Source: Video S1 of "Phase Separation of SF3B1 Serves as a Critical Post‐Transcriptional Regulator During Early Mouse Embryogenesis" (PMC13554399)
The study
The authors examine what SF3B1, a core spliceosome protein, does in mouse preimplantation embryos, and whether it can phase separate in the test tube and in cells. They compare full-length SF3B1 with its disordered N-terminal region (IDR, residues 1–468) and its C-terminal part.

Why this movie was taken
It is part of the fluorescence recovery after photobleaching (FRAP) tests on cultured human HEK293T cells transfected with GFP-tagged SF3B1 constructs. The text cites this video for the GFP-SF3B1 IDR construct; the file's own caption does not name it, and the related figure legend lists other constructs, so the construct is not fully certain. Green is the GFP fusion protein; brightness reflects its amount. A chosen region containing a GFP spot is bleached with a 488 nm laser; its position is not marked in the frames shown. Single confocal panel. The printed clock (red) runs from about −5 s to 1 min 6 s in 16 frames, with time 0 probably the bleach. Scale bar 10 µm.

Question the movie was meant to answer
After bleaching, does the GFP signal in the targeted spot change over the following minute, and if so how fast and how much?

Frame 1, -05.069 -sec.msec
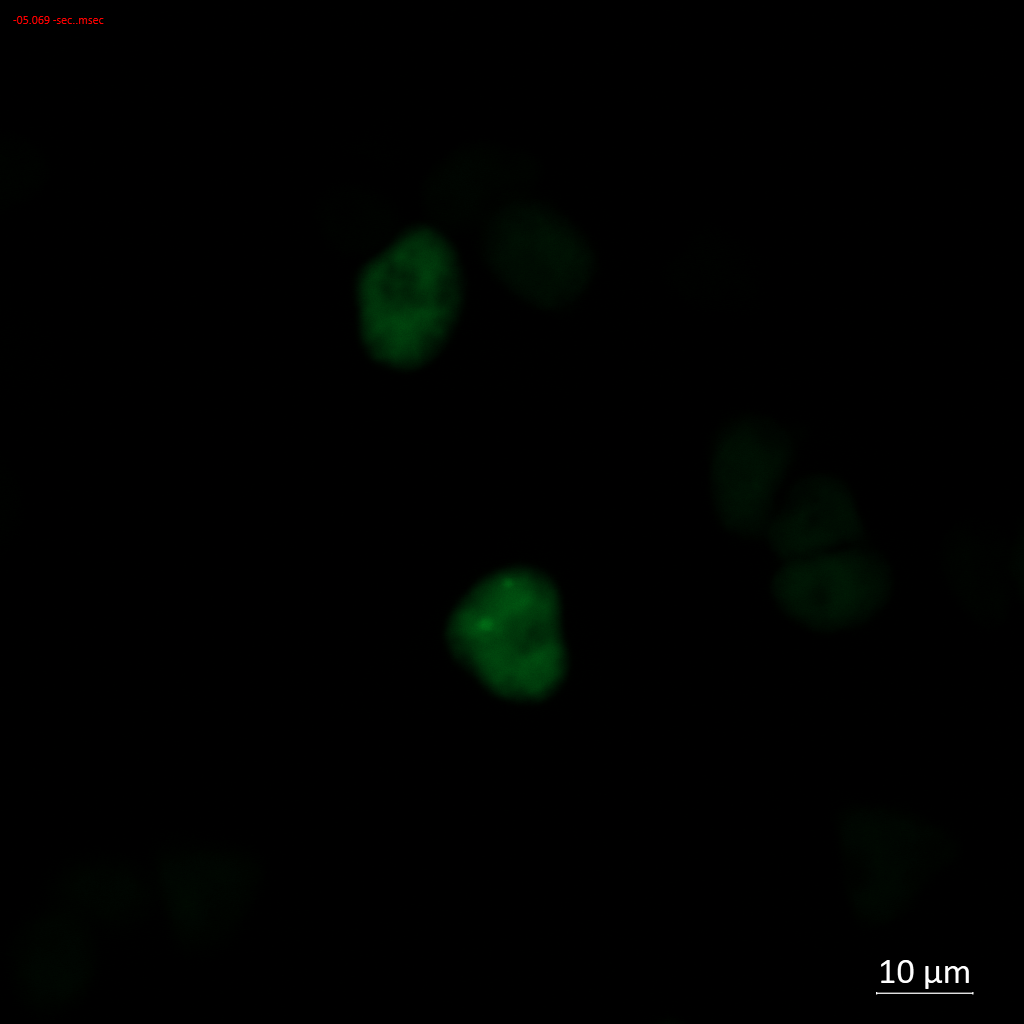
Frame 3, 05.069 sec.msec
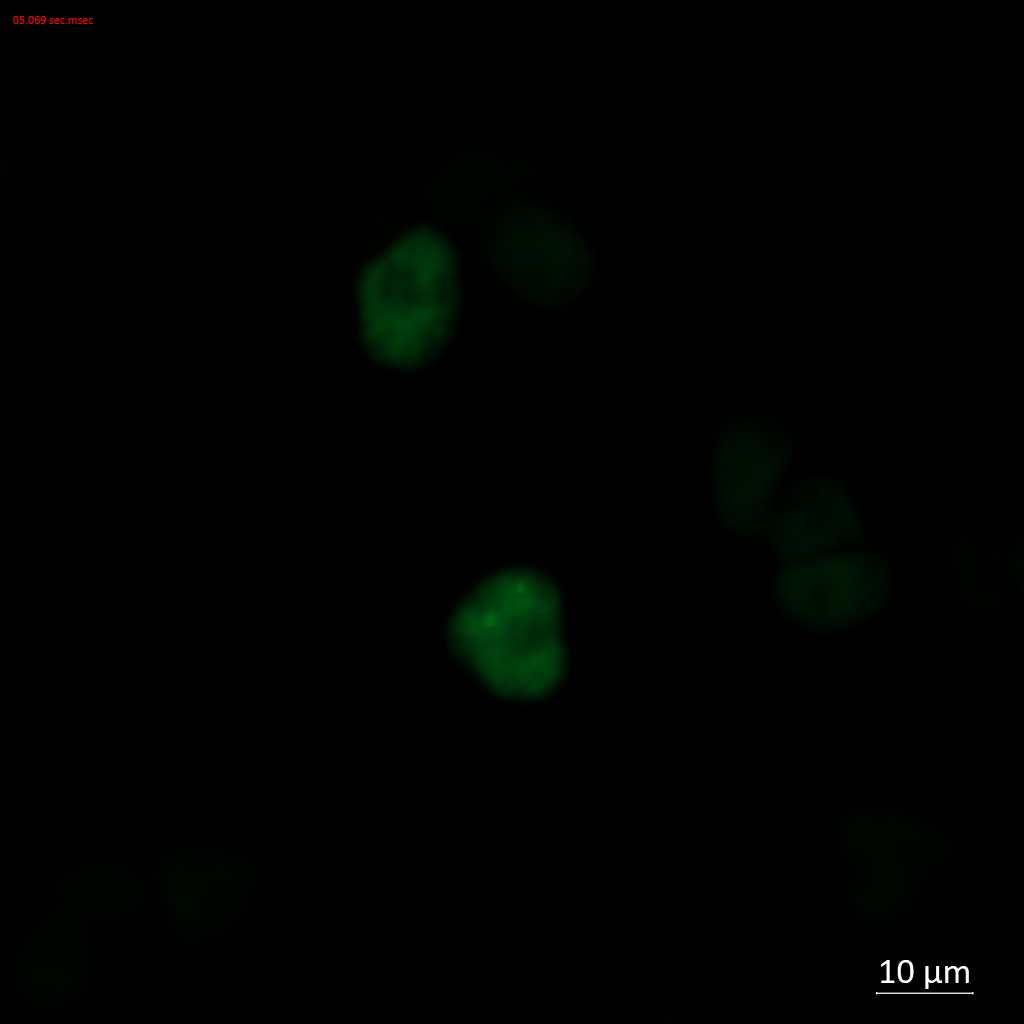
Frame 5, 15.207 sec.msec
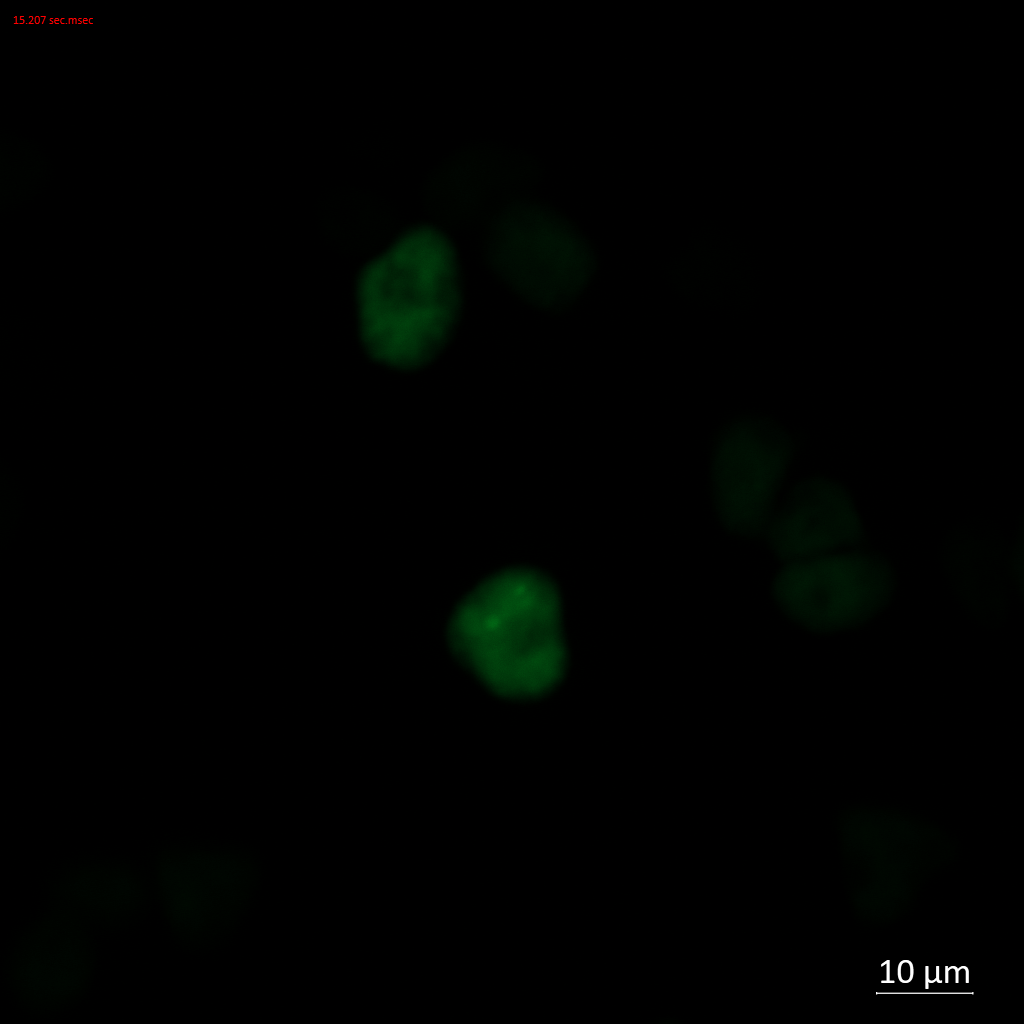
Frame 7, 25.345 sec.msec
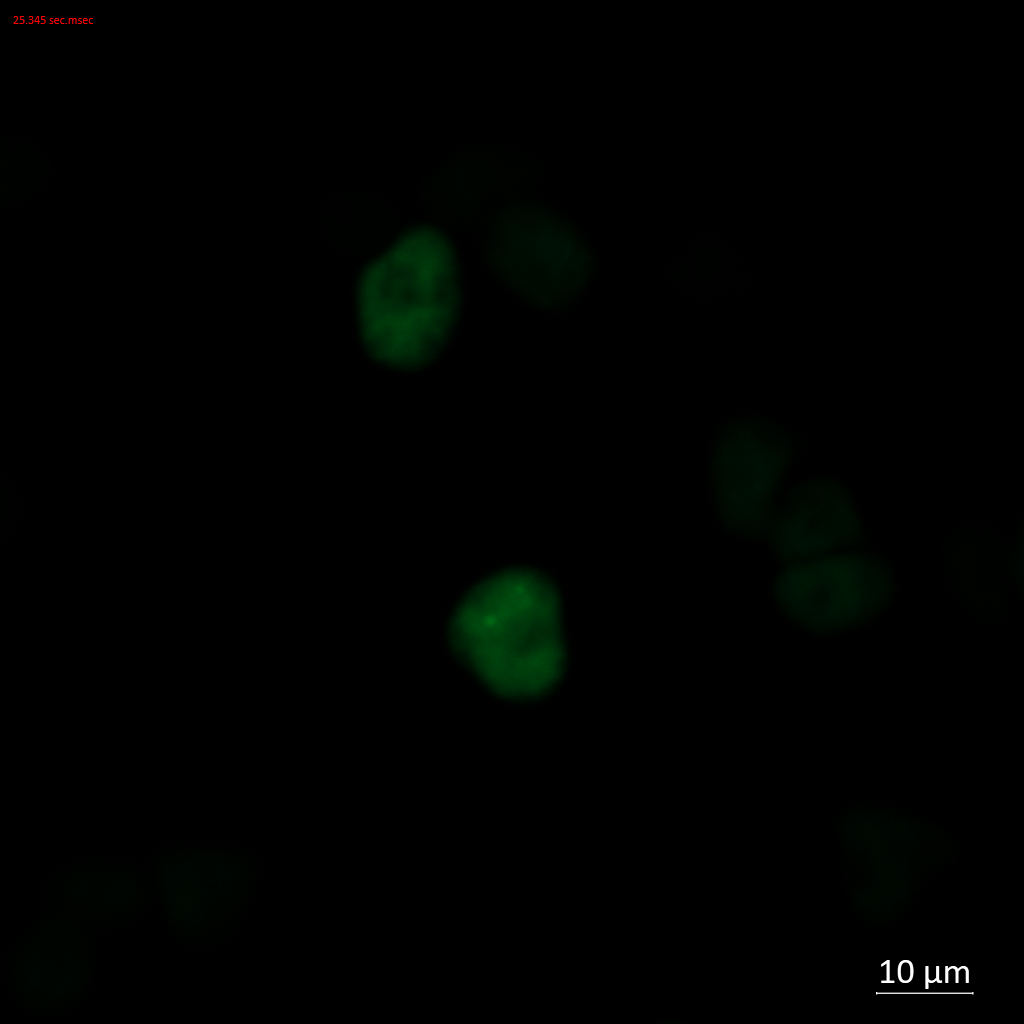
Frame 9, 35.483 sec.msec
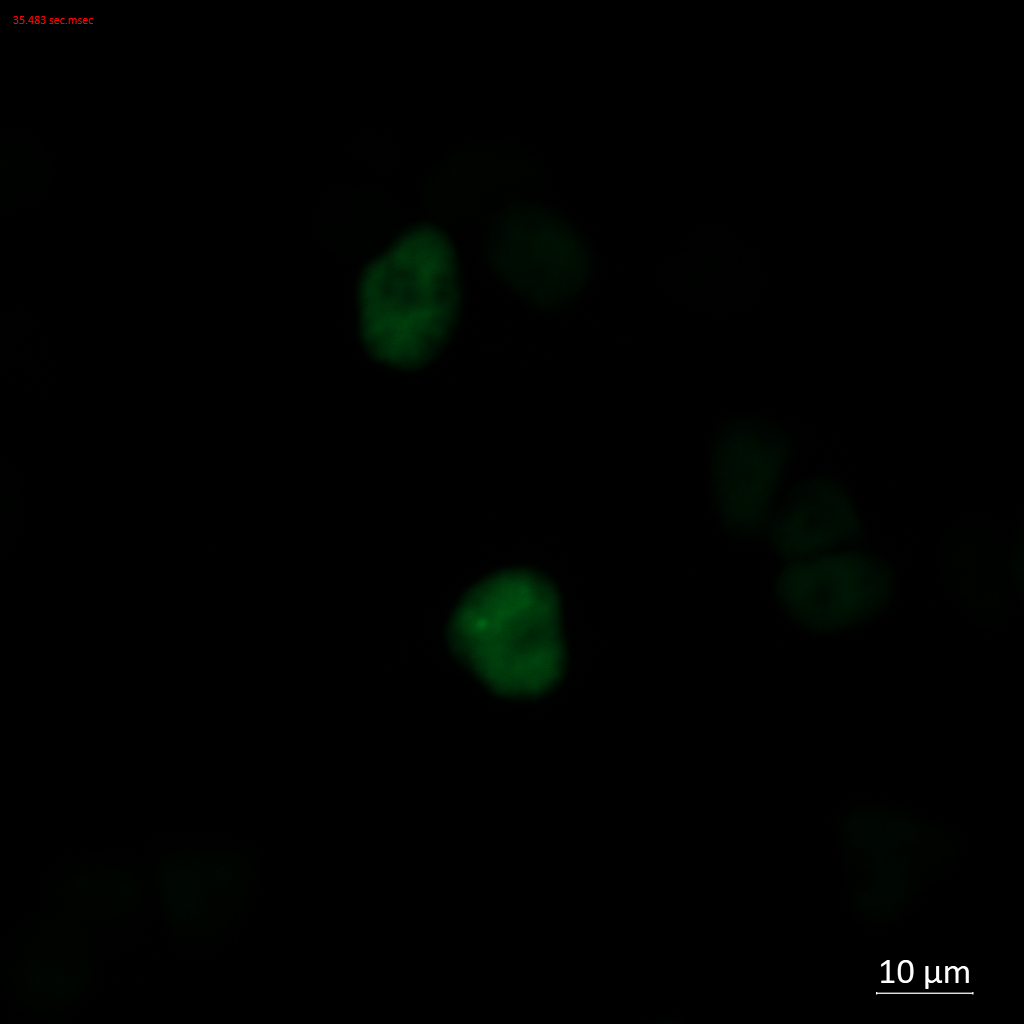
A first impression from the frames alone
A FRAP movie with no identifiable bleach: the target nucleus fades no faster than the reference. Seen: no focus goes dark, no dark hole appears, and both strongly expressing nuclei fade together by about 1% per frame. The larger focus loses only about a fifth of its contrast, and the loss deepens until 10 s instead of being greatest at time 0. Established: GFP bleaching is irreversible over a minute, so an effective bleach in a mobile pool should leave a lasting drop in the target nucleus relative to other nuclei, even if the hole itself closes before imaging. Inference: little of the nuclear pool was bleached, or the target was very small or lay elsewhere. The movie therefore does not by itself demonstrate exchange of the protein. A bleach confined to a small focus could cost too little total signal to detect.

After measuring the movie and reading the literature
Photobleaching movie shows no clear bleach or recovery
The single movie cited as showing fast refilling of bleached protein spots contains no clear bleached spot and no measurable loss from the nucleus, so it cannot show how mobile the protein is, whether the bleach was too small, too weak, or refilled before the next image five seconds later.

What cannot be tested comes first: this file does not say whether, where or how strongly the laser bleached, and the paper has no second movie. What follows concerns one movie, one foci-bearing nucleus and its two foci.

After a bleach the target should darken and then refill. The foci-bearing nucleus instead fades by 1.13% per frame and its bright neighbour by 1.15%, the ordinary cost of imaging. At time 0 the step relative to the other nuclei is -0.05 +/- 0.28%, while synthetic losses of 1-5% are recovered. None of 15 intervals has a downward target step. Injected holes of 20-30% depth in the nuclear body are found, and a 20% bleach of the larger focus would drop its disc by 20.9%; the movie shows 3.8%.

Some measurements point the other way. The raw target/reference ratio falls 0.55% at time 0, and the largest local drop falls there too, on the place a small focus had left by moving about 1 um. The larger focus sits 4-5% low for three frames and then returns, a recovery-like shape. But it is lowest at 10 s, a later unprompted dip is deeper, and its integrated signal does not return. A shallow focus bleach is thus not excluded.

The first reader's observation is confirmed. Its interpretation is partly supported: the movie does not demonstrate exchange, but the whole-nucleus test cannot see a small target, since a fully bleached 1 um disc is only 0.53% of nuclear area. No hole is also what fast exchange predicts. GFP-tagged splicing proteins in HeLa nuclei recover with half-times under 0.5 s when imaged every 78 ms (PMC2041977). At 0.7 um2/s a small hole would be about 97% closed after 3 s, and frames here are 5.07 s apart. Fast exchange after a small bleach is my preferred inference; a failed or absent bleach is the main rival.

The paper cites this video alone for rapid IDR recovery; the Figure 7e,f legend names only the full-length and C-terminal proteins. Methods give 1 s intervals, unlike the clock, and no reference correction. Supplement legends show no FRAP. The figure images are not supplied.

Raw files with the bleach region, and a sub-second repeat with a half-nucleus bleach and a fixed-cell control, would decide. As biology this is ordinary: a limit of sampling or bleach depth, useful as a caution about one piece of evidence.

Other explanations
1. No effective bleach, or an unbleached or wrong file (about 27%). For: no step or clear hole; spacing stays 5.069 s across time 0, though a timed series with idle time would hide a bleach; clock (5 s) disagrees with Methods (1 s). Against: the negative clock value marks an event at time 0; the paper calls it FRAP.
2. A shallow bleach of the large focus with slow refilling (about 14%). For: disc dips 4-5% for three frames and returns by about 30 s; fitted peak 0.88, 0.83, 0.78, then 0.92-0.95. Against: lowest at 10 s, not 0 s; an unprompted later dip is twice as deep on the disc (frame 15); integrated signal does not return; the focus moves 2-8 px per frame. Not excluded.
3. Target in a dim cell or out of frame (about 4%). Against: nothing stood out in five other regions, which were noisier.
4. Saturation, display scaling or repeated frames (under 1%): peak 110 of 255, smooth fade, all frames differ.

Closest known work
Nearest: PMC2041977 (opened): FRAP of GFP splicing proteins including SF3a120 in HeLa nuclei; half-times under 0.5 s, 78 ms imaging, 110 ms bleach of 0.59 um radius. Same: splicing factors in speckles and nucleoplasm. Differs: fast enough to see recovery; SF3B1 not among the proteins listed.
PMC2278372 (opened): GFP-U1-70K in plant cells; full recovery within 10-20 s, imaged every 98-250 ms.
PMC6901260 (opened): FRAP of several splicing factors in three compartments; SF3B1 not listed.
PMC9758202 (opened): classical FRAP cannot by itself separate phase separation from clustered binding; normalises to an unbleached reference and to bleach depth.
PMC6451077 (abstract only): FRAP model including diffusion during bleaching and bleaching by imaging.
Left as new: only that this particular video does not show what it is cited for. My searches found no other FRAP of the SF3B1 IDR and no comment on the video; they cover open PubMed Central titles and abstracts only.

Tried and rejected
Bleach at a later frame: no downward target step in 14 later intervals. Hole in another nucleus: none stood out. Raw 0.55% ratio drop as the bleach: -0.15 +/- 0.28% or less once the smooth fade is modelled. Large-focus dip as FRAP: kept as rival 2, since later changes are larger but its shape is recovery-like. Small-focus bleach: its disc brightens 7.4% at time 0, but bleaches of 20% or less would be lost in its swings. Phase-correlation registration failed on this library; replaced by least squares. Figure and supplement pages could not be opened.

